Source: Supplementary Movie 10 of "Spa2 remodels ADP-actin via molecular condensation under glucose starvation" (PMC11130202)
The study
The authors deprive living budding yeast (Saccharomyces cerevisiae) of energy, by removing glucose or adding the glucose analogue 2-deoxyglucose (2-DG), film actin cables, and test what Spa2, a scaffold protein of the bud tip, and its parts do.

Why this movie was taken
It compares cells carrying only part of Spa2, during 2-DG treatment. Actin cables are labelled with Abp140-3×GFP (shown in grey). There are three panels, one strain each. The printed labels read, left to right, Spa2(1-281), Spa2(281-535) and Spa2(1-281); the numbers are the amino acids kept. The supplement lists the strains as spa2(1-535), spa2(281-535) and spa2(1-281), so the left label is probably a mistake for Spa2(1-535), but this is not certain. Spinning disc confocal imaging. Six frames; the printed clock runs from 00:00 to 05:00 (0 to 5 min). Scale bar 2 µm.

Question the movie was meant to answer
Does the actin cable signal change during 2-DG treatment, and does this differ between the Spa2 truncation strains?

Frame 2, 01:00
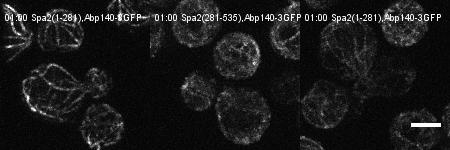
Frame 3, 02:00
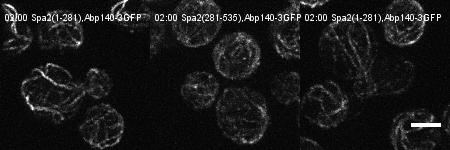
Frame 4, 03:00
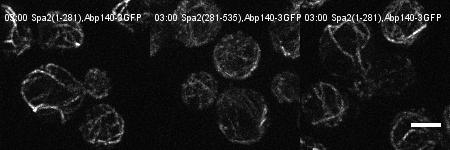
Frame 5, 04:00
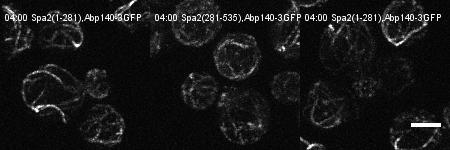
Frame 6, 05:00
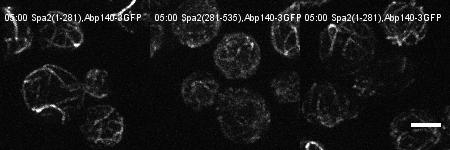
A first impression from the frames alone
A cortical cable bows inward and then holds its arch, with one end at a bright cortical focus. Seen: the bundle follows the mother's cortex at 01:00, starts to bow inward at 02:00 and keeps almost the same arch from 03:00 to 05:00. Faint signal along the earlier cell outline lies outside it. Established: normal cables turn over within tens of seconds, so a bent shape should not last for minutes. Inference: a stiff, cross-linked bundle pinned at its ends may have buckled under continued formin-driven growth or myosin pull, then lost turnover and kept the bend as energy fell. It could also lie against an invaginated plasma membrane or a swollen vacuole, which would make it a readout of cell-surface or organelle deformation. A neighbouring cell's cable is less likely but not excluded.

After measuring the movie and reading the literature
Starved yeast actin bundle bends, then stays bent
In one energy-starved yeast cell, one actin bundle at the cell edge appears to bow inward over two minutes and then keeps that curve for at least two more; the holding fits the cable stabilisation already reported for this strain, while the cause of the bend cannot be read from a flat movie.

Whether the cable really left the cell surface cannot be tested here: that needs depth and a membrane label, which this file lacks.

What is seen is one bundle in one mother cell, probably Spa2(1-535), during 2-DG treatment. At 0:00 the signal follows the outline and at 1:00 it is nearly straight between a bright focus and a second end near the outline. The middle then lies 0.53 µm inside the chord at 2:00 and 0.66-0.68 µm from 3:00 to 5:00; over the last two minutes it moves by only about one pixel per step. Field drift and bleaching do not explain it. No other edge cable in the five other movies was seen to bow and then hold.

The holding has a good explanation. I compared the brightest ridges between frames in every scored cell. Late in the movies the pattern stayed in place in 9 of 9 Spa2(1-535) cells, 0 of 5 Spa2(281-535) cells and 1 of 5 Spa2(1-281) cells; 1 of 3 wild-type cells under glucose starvation also held. The cut-off was chosen after seeing the values and other strains' cables are dimmer, so this is support, not proof. It agrees with the paper, which says Spa2(1-535) stabilises cables under energy starvation, though it plots only intensity.

The bow is less certain. Stacks spanned 7.5 µm and the matching pictures are maximum projections. In a flattened picture, a cable sliding over the dome of the cell looks as if it dips inside, and the trace can be placed on a sphere fitted to the cell. That is feasibility only, and it requires the bundle to lengthen. The late dark cell centre fits a full projection less well and leaves room for an organelle. I give the surface reading about 50% and true bending about 27%. Growth or myosin pull as the cause is untested; bni1Δ, bnr1Δ and myo2-66 cells still show curved cables after 2-DG, so none of these alone is needed for curved cables as such.

Curved cables are common in the paper's figures, in all three strains, and in phalloidin staining. The nearest other paper opened, PMC5349148, reports cables lasting in glucose-depleted yeast. The bow itself was not found described, but as a single event at one-minute sampling it is of modest interest. Fast z-stacks with a membrane and a vacuole marker would decide it.

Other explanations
For the bow: 1. True bending or buckling into the cytoplasm, by growth or myosin pull, then held: about 27%. For: ends stay near the outline while the middle moves, path lengthens about 20%, intensity rises, so material may be added. Against: no z or force data; in Supp. Fig. 2a bni1Δ, bnr1Δ and myo2-66 cells still show thick curved cables at 5 min 2-DG (by eye, end point only), so no single one of these is needed for curved cables, though redundancy is possible. 2. Wrapped round a vacuole or other organelle: about 12%. For: smooth arc and dark cell centre late. No marker. 3. A new cable replacing the old between one-minute frames: about 7%; the intermediate at 2:00 argues against. 4. Invagination: about 3%; haze at the old edge argues against. 5. Neighbour's cable or drift: about 1%.

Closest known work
Nearest opened: PMC11130202 (source): same strains and treatment, cable stabilisation by Spa2(1-535); does not describe a bow or time-resolved shape. PMC5349148 (opened, passages): cables persist in live glucose-depleted yeast at 80 min; no Spa2, no bending seen in the passages. It cites Xu & Bretscher 2014, 'Rapid glucose depletion immobilizes active myosin V on stabilized actin cables', and Yu et al. 2011, 'Cortical actin dynamics driven by formins and myosin V': both known by title only, not found in search, so leads. PMC7900418 (opened): disorganised cables in bil2Δ, no buckling passage. PMC4480850 and PMC4832064 (opened, keywords): no cable buckling passage. Left as new: one observed bow, and a small frame-to-frame persistence count that supports the paper's claim.

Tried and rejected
Drift (at most 0.8 px per step). Bleaching (intensity rises). Invagination (haze at old edge, but t only 2.1-3.1). First circle fit in a check was distorted (residual 3.2 px), redone in a check (0.8 px). Automatic edge tracing too noisy. Pixel correlation was a poor measure of persistence: it gave 0.84 for a spa2(1-281) cell that the ridge measure scored below its null. Against strain specificity: one spa2(1-281) cell (0.73) and one WT cell (0.79) also held. Against full projection: dim centre late. In the first report I gave the surface reading 65%; now 50%. Bundle width (0.13-0.23 µm) is at the resolution limit and not used.

